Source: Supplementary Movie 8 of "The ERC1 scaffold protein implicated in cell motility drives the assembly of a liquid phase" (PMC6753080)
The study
The authors express GFP-tagged ERC1, a scaffold protein linked to cell motility, and shortened versions of it in cultured cells. They examine the cytoplasmic assemblies that contain these proteins and how the protein in them behaves, partly by fluorescence recovery after photobleaching (FRAP).

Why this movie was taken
It is one of three matching FRAP movies (7–9) comparing full-length ERC1 with two N-terminal deletions. Here a live COS7 cell expresses GFP-ERC1-Δ51, which lacks the N-terminal low-complexity region. Grey level is GFP fluorescence, i.e. the tagged protein. Single-channel confocal view, central cytoplasmic plane, 37 °C. A spot 2 µm in diameter on a large GFP-positive assembly (arrow) is bleached once with the 488 nm laser for 0.2 s. One frame every 0.2 s, about 24 s in total. No clock or scale bar is visible in the first and last frames. The paper does not name the other structures in view.

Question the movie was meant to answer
What happens to the GFP signal in the bleached spot over time when ERC1 lacks this N-terminal region?

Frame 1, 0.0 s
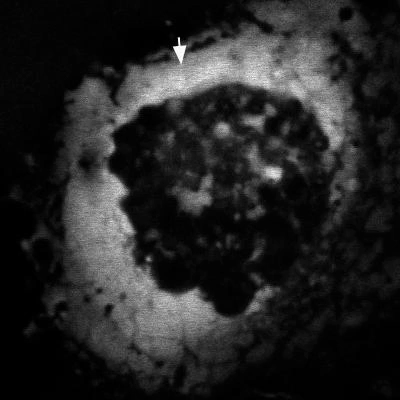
ERC1 is a long, mostly coiled-coil scaffold that self-associates and, in other work, joins partners such as liprin-α1 and LL5 at the edge of migrating cells, where it supports adhesion turnover. Overexpressed ERC1 can also gather into large cytoplasmic assemblies. This COS7 cell expresses GFP-ERC1-Δ51, without the N-terminal low-complexity stretch, and it still builds one: a broad, nearly continuous band of concentrated protein curving around a lobed compartment that largely excludes it. Losing this region therefore does not abolish accumulation here. The excluded compartment could be the nucleus or a vesicle-rich perinuclear area; its scattered GFP-positive patches leave this open. Small dark holes in the band are probably organelles displaced by the scaffold, and the weak, mottled signal beyond it suggests a sparser pool.

The arrowed part of the band is uniformly bright, so the protein there has not yet been bleached. A laser pulse will soon destroy the GFP in a 2 µm spot without removing the protein. Recovery would require unbleached molecules to move in, from the rest of the assembly or the surrounding cytoplasm; a persistent dark spot would mean tightly held molecules. Smooth texture alone cannot distinguish a fluid assembly from a gel.

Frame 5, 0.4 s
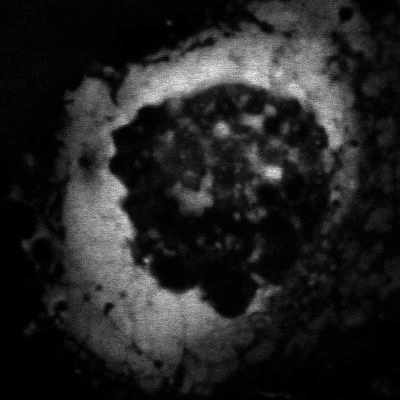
The ERC1-Δ51 assembly is still in its unperturbed state: the protein at the target site remains as bright as in the band on either side, so the bleach has not yet happened. The band, its embedded holes and the patches inside the lobed compartment keep their shape and place over these 0.4 s, and the slight grain differences between frames are only scan noise.

This stillness does not mean the molecules are still. While every copy carries working GFP, one ERC1-Δ51 molecule replacing another leaves the signal unchanged, so even rapid exchange would be invisible. What the frames do show is that the assembly as a whole is not drifting or reshaping on this timescale, and that imaging light alone is not visibly dimming it. That gives a steady baseline, so a later local loss at this site could be attributed to the pulse, and its refilling to protein movement.

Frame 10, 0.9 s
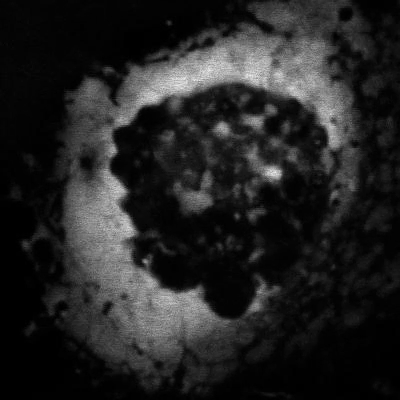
The ERC1-Δ51 assembly keeps its overall form, and the target site is still fully bright, so the pulse has not yet struck and the baseline is steady. A soft-edged dark patch lies in the part of the band flanking the lobed compartment, away from the target. It was there from the first frame, neither fills nor spreads over these 0.5 s, and is probably an organelle or other structure that excludes the scaffold.

Membrane organelles are probably what shift here. Small protein-free holes in the band fade, others sharpen, and a notch deepens at the compartment's border, through organelle movement or a slight focus change. Faint rings inside the compartment and its scalloped edge look like packed vesicles or vacuoles, favouring a vesicle-rich region over the nucleus.

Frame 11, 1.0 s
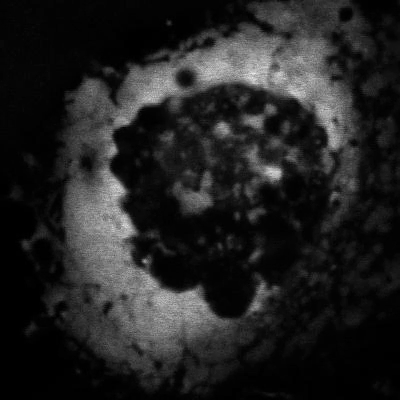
The laser pulse has now destroyed most GFP fluorescence in a small disc of the ERC1-Δ51 assembly. A sharp, round, nearly black spot has appeared in the band capping the lobed compartment, where the signal was bright and unbroken one frame earlier. The protein is presumably still there, only invisible, since the band around the spot keeps its outline. The older dim patch in the flank persists unchanged, so it is not this bleach mark and is more likely an organelle or a local gap in the scaffold.

The deep core means that unbleached molecules did not refill the disc substantially during the pulse and scan. Its edge is graded, however, and the adjoining band looks somewhat dimmer than before. Bleached molecules may already be mixing outward, but scattered or out-of-focus laser light would leave a similar halo. If exchange is under way, the core should now brighten from its rim inward.

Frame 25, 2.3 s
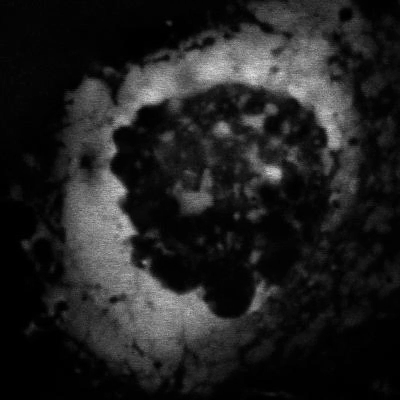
Unbleached ERC1-Δ51 is moving into the bleached disc and mixing with the darkened copies, so at least part of the protein is mobile within the dense assembly. Relative to the rest of the band, the disc climbs from about 16% of its pre-pulse signal to 30% by 1.4 s and 48% by 2.3 s: fast at first, then slowing. It has not yet regained half of what it lost. The mark also softens and widens, from about 2 to 2.5 µm across, while its total deficit shrinks by roughly a third. The widening favours diffusion between the disc and adjoining band; the shrinking deficit suggests that fresh copies also arrive from above and below the focal plane or from the cytoplasm. The fainter dimming of the surrounding band largely clears within about a second. Reversible GFP dark states may add a little recovery but would not explain the widening.

The band's outline and most nearby holes hold their places, so molecules are being rearranged without visible bulk flow. The dark flank patch does not fill, supporting a structure that excludes the scaffold. Exchange over seconds suggests fluid-like behaviour, probably through short-lived contacts that still slow the protein well below free diffusion. Whether deleting the N-terminal region sets this speed requires the full-length comparison.

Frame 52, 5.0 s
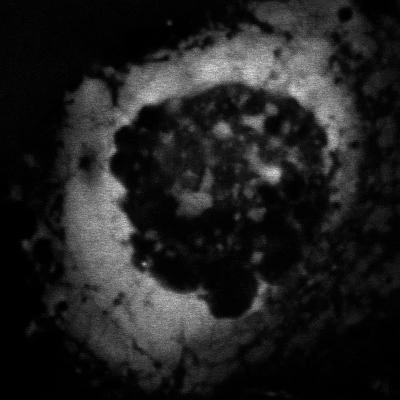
ERC1-Δ51 is recovering more slowly now. The bleached disc regains half of its lost signal at about 3.6 s, some 2.6 s after the pulse, and by 5.0 s stands at about 63% of its pre-pulse level relative to the rest of the assembly. To the eye it is a faint, edgeless dimness, because the mark has blurred to nearly 3 µm. More than half of the protein there has therefore been replaced. The slowing fits diffusion, in which the steep differences flatten first, but tighter, slower-exchanging contacts would also slow it. Fresh molecules probably arrive along the band, with some from above and below the focal plane.

The flank patch stays dark while the bleached site fills, further evidence that it excludes the scaffold. Inside the lobed compartment, some GFP-positive patches change shape slightly and one border lobe shifts, probably as vesicles jostle. The assembly itself keeps its overall form, so its molecules turn over within a stable body.

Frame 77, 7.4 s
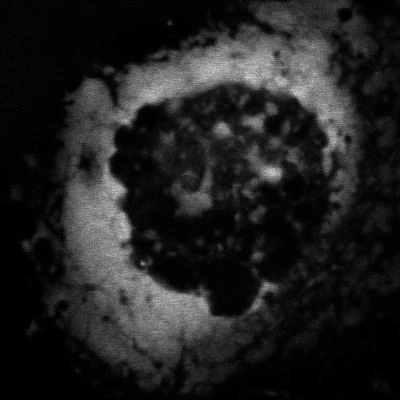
Exchange of ERC1-Δ51 keeps refilling the target site, now in a slow second phase: relative to the rest of the assembly, the disc rises from about 63% to 70% of its pre-pulse signal over these 2.4 s. It looks almost level with its neighbours, but that is misleading, since this was one of the brightest parts of the band before the pulse. It should still be brighter than the adjoining scaffold and is instead slightly dimmer. About a third of the lost signal is still missing. The shortfall could reflect bleached copies that leave slowly, or protein held by longer-lived contacts.

Small protein-free holes continue to change within the band. A faint dark streak emerges in its upper part from about 6.2 s, and a hole on the flank opposite the old dark patch becomes sharper. These are probably organelles moving through the scaffold or into focus; the streak's late appearance argues against residual bleaching. The assembly's outline and the larger patches inside the compartment otherwise hold their positions, so this local rearrangement occurs without visible flow of the whole body.

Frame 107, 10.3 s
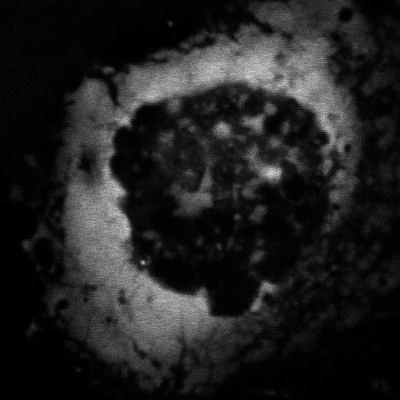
ERC1-Δ51 is still exchanging slowly at the target site. Relative to the rest of the assembly, the disc gains a few more percent, from about 70% to 74% of its pre-pulse signal in these 2.9 s. The step is small and close to the brightness changes in unbleached parts of the band, but it continues the earlier rise, and a shallow dip remains centred on the spot. Replacement is thus incomplete some 9 s after the pulse, either because bleached copies must travel farther to disperse or because some of the protein is held longer.

Other changes are at the scaffold's margins. On the flank opposite the old dark patch, GFP signal gradually fills out around the small holes, a new faint hole appears, and a narrow strip of scaffold beside the compartment shrinks. A pointed scaffold projection also sharpens beside the compartment's lowest lobe. The dense phase probably deforms around shifting vesicles, as a soft, fluid material would, but slight focus drift could contribute. The larger patches and the flank's dark spot persist, so the overall architecture holds.

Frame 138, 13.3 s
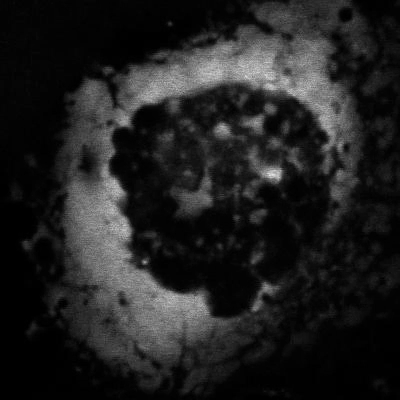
ERC1-Δ51 creeps further towards recovery: relative to the rest of the assembly, the disc rises from about 74% to 77% of its pre-pulse signal. A change this small in one interval is within the fluctuation of unbleached scaffold, so it counts only as part of the longer slow rise.

The scaffold around it is still being subtly rearranged. In the cap, small holes shift or fade. A step between brighter and dimmer scaffold deepens slightly, its dimmer side falling from about 69% to 66% of the brighter side. The step was already there before the pulse, away from the target, so it is not a difference in bleached fraction. It more likely marks local protein content, perhaps where thin membranes or organelles displace scaffold within the optical section.

On the flank opposite the old dark patch, the dark gap separating a scaffold strip from the main band becomes clearer. The compartment's lowest lobe becomes rounder as the scaffold point beside it blunts, consistent with soft material yielding around a vesicle, though focus drift could contribute. The larger GFP-positive patches keep their places.

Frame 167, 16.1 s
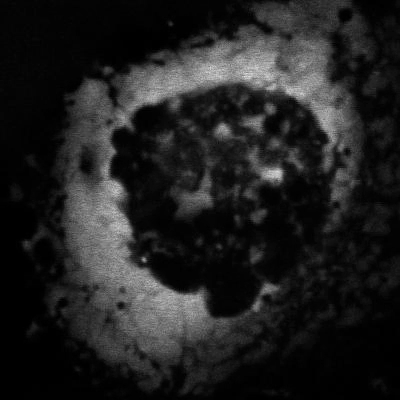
ERC1-Δ51 at the target site is now at about 80% of its pre-pulse signal relative to the rest of the assembly, up from 77%, and a faint dip remains centred there. Exchange is slow by now, and single steps are hard to tell from ordinary brightness changes in the band. The step between brighter and dimmer scaffold in the cap persists and deepens a little more. Because it predates the pulse and survives while the bleach mark flattens, local exclusion or thinning of the scaffold is the better explanation.

Small bodies keep moving through or against this mobile protein. Between the old dark patch and the compartment's lowest lobe, an elongated protein-free hole becomes compact and round, and by 15.6 s a second, smaller hole is clear beside it. An organelle may have turned or a neighbour entered the focal plane; division cannot be judged from one plane. Dark streaks farther along the band fade without leaving scars, as expected if mobile scaffold closes in behind displaced membranes, though they may simply have left focus. The assembly's overall outline holds.

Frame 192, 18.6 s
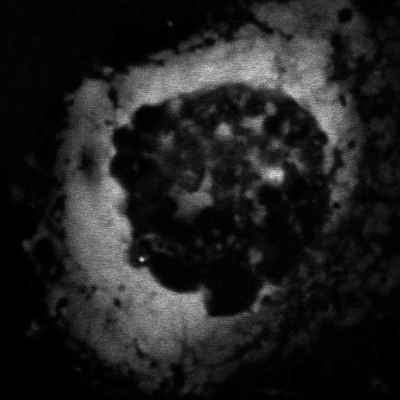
ERC1-Δ51 at the bleached site stands at about 82% of its pre-pulse signal relative to the rest of the assembly; any gain over these 2.5 s is too small to separate from ordinary brightness changes in the band. The step in the cap persists, its dimmer side still about two-thirds as bright as its neighbour, with a small dark spot near the boundary. A lasting structure that thins or excludes the scaffold fits this best.

Other small bodies keep displacing the scaffold. On the flank opposite the old dark patch, a faint hole turns dark from about 16.7 s and then elongates, as an organelle entering the plane or turning would. Beside the compartment's lowest lobe, a dark hole stays lodged against the scaffold arm, probably a small organelle caught between the arm and the scaffold outside it. A GFP-bright dot in a pocket of the compartment's border also sharpens, possibly a small scaffold cluster coming into focus. The dark flank patch becomes more ragged but does not fill, and the overall assembly keeps its form.

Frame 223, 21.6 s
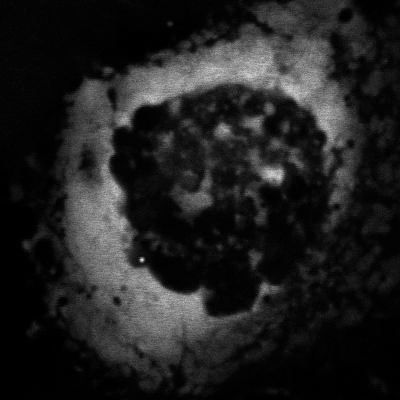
ERC1-Δ51 at the bleached site stays near 83% of its pre-pulse signal relative to the rest of the assembly, with little change over these 3 s. Exchange has become too slow to resolve in this interval, and a minority of the protein there may be held more tightly, though local thinning of the scaffold could leave the same shortfall. The step in the cap and its small dark spot remain clear at 21.6 s, a stable local exclusion or thinning of scaffold.

Beside the compartment's lowest lobe, the curved scaffold arm straightens into a thin strand with a broader tip, and the lobe's adjoining edge becomes straighter. Mobile scaffold is probably being squeezed between neighbouring vesicles, although slight focus drift could contribute. The recently darkened hole on the opposite flank ends up at the scaffold's outer edge and loses contrast, as a small organelle shifting outward or leaving the plane would. The GFP-bright dot, the larger internal patches and the dark flank patch hold their places, so the architecture remains stable while its molecules are exchangeable.

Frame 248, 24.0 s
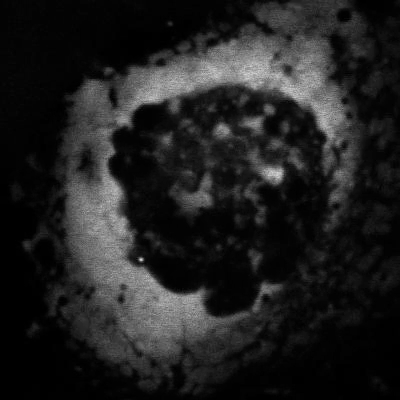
ERC1-Δ51 ends the movie with its bleached site at about 84% of the pre-pulse signal relative to the rest of the assembly, some 23 s after the pulse. Roughly four-fifths of the lost signal has returned: about half within 2.6 s of the pulse, the rest ever more slowly. The site no longer stands out, yet it has not regained its earlier brightness above its neighbours. Most of the protein here is therefore exchangeable, with the remainder either slower or not yet dispersed. Whether the missing N-terminal region changes this exchange needs the matching full-length movie.

The step in the cap persists, its dimmer side still about 60% as bright as the other. Its small dark spot shifts away from the border, and a second one is distinct nearby by 23.6 s. This fits organelles or membranes rearranging within the scaffold, though a focus change could also contribute.

On the flank below the old dark patch, two protein-free holes draw closer together, and the dark hole beside the thin scaffold arm at the lowest lobe stays in place. The dark patch never filled, and the assembly kept its outline throughout: a stable body made of largely mobile molecules.

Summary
ERC1-Δ51 lacks the N-terminal low-complexity region but still accumulates in a large, dense assembly, a band around a lobed compartment that largely excludes it. Before the pulse (0.0–0.9 s) the target site is bright. By 1.0 s the laser has destroyed GFP fluorescence in a small disc, leaving the surrounding band intact. Unbleached molecules then replace and mix with the darkened ones, quickly at first and then ever more slowly. Relative to the rest of the assembly, the disc regains 48% of its pre-pulse signal by 2.3 s, 63% by 5.0 s, 74% by 10.3 s and about 84% at the end. The mark widens from about 2 to nearly 3 µm as it fades, which favours diffusion within the dense protein, probably allowed by short-lived contacts; its shrinking total deficit points to added supply from above, below or the cytoplasm. The assembly keeps its outline for 24 s, while small protein-free holes, probably organelles, shift through it. Stable architecture therefore coexists with exchanging molecules.

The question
Without this region, the bleached spot recovers substantially but not completely. Half of the lost signal returns about 2.6 s after the pulse, and about four-fifths by the end, with a slow phase after roughly 5 s. The spot seems to vanish by about 7 s partly because it was brighter than its neighbours beforehand; about a third of the loss was then still missing. Most ERC1-Δ51 here is mobile, while up to a fifth is slow, tightly held, or lost from the spot through local thinning or incomplete dispersal of bleached copies. Measured the same way, the one full-length cell (movie 7) is slower, half-recovering in about 5.5 s and reaching about 76%; the Δ147 cell (movie 9) is faster, in about 0.9 s and nearly completely. This order suggests that N-terminal deletion loosens the contacts, but one cell of each, with differently shaped assemblies and bleach depths, cannot establish it. Recovery in a bleached spot alone also does not prove a liquid, since binding to clustered sites can look the same [PMC9758202].

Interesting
First, a dark patch in the flank is already present at 0.0 s and never fills, although bleached scaffold elsewhere in the band recovers within seconds. An organelle or other structure probably excludes ERC1 there (fairly confident). Membrane and organelle markers, z-stacks or electron microscopy would test this.

Second, the scaffold wraps a compartment roughly ten bleach-spot widths across, nucleus-sized, with a scalloped border and internal GFP patches. It could be packed vesicles coated by adhering scaffold, or a nucleus indented by neighbours (uncertain). DNA, lamin and endosome or lipid-droplet markers would decide; bleaching the internal patches would show whether they connect to the band.

Third, despite mobile molecules, the assembly stays irregular instead of rounding up, and a sharp brightness step in the cap is present before the pulse and lasts the whole movie, its dimmer side slowly falling from about 75% to 62% of the brighter side. Membranes or cytoskeleton may constrain or divide a fluid, or its viscosity may be high (moderately likely). Longer imaging with membrane dyes, gentle cytoskeletal disruption, and bleaching one side of the step could separate these.

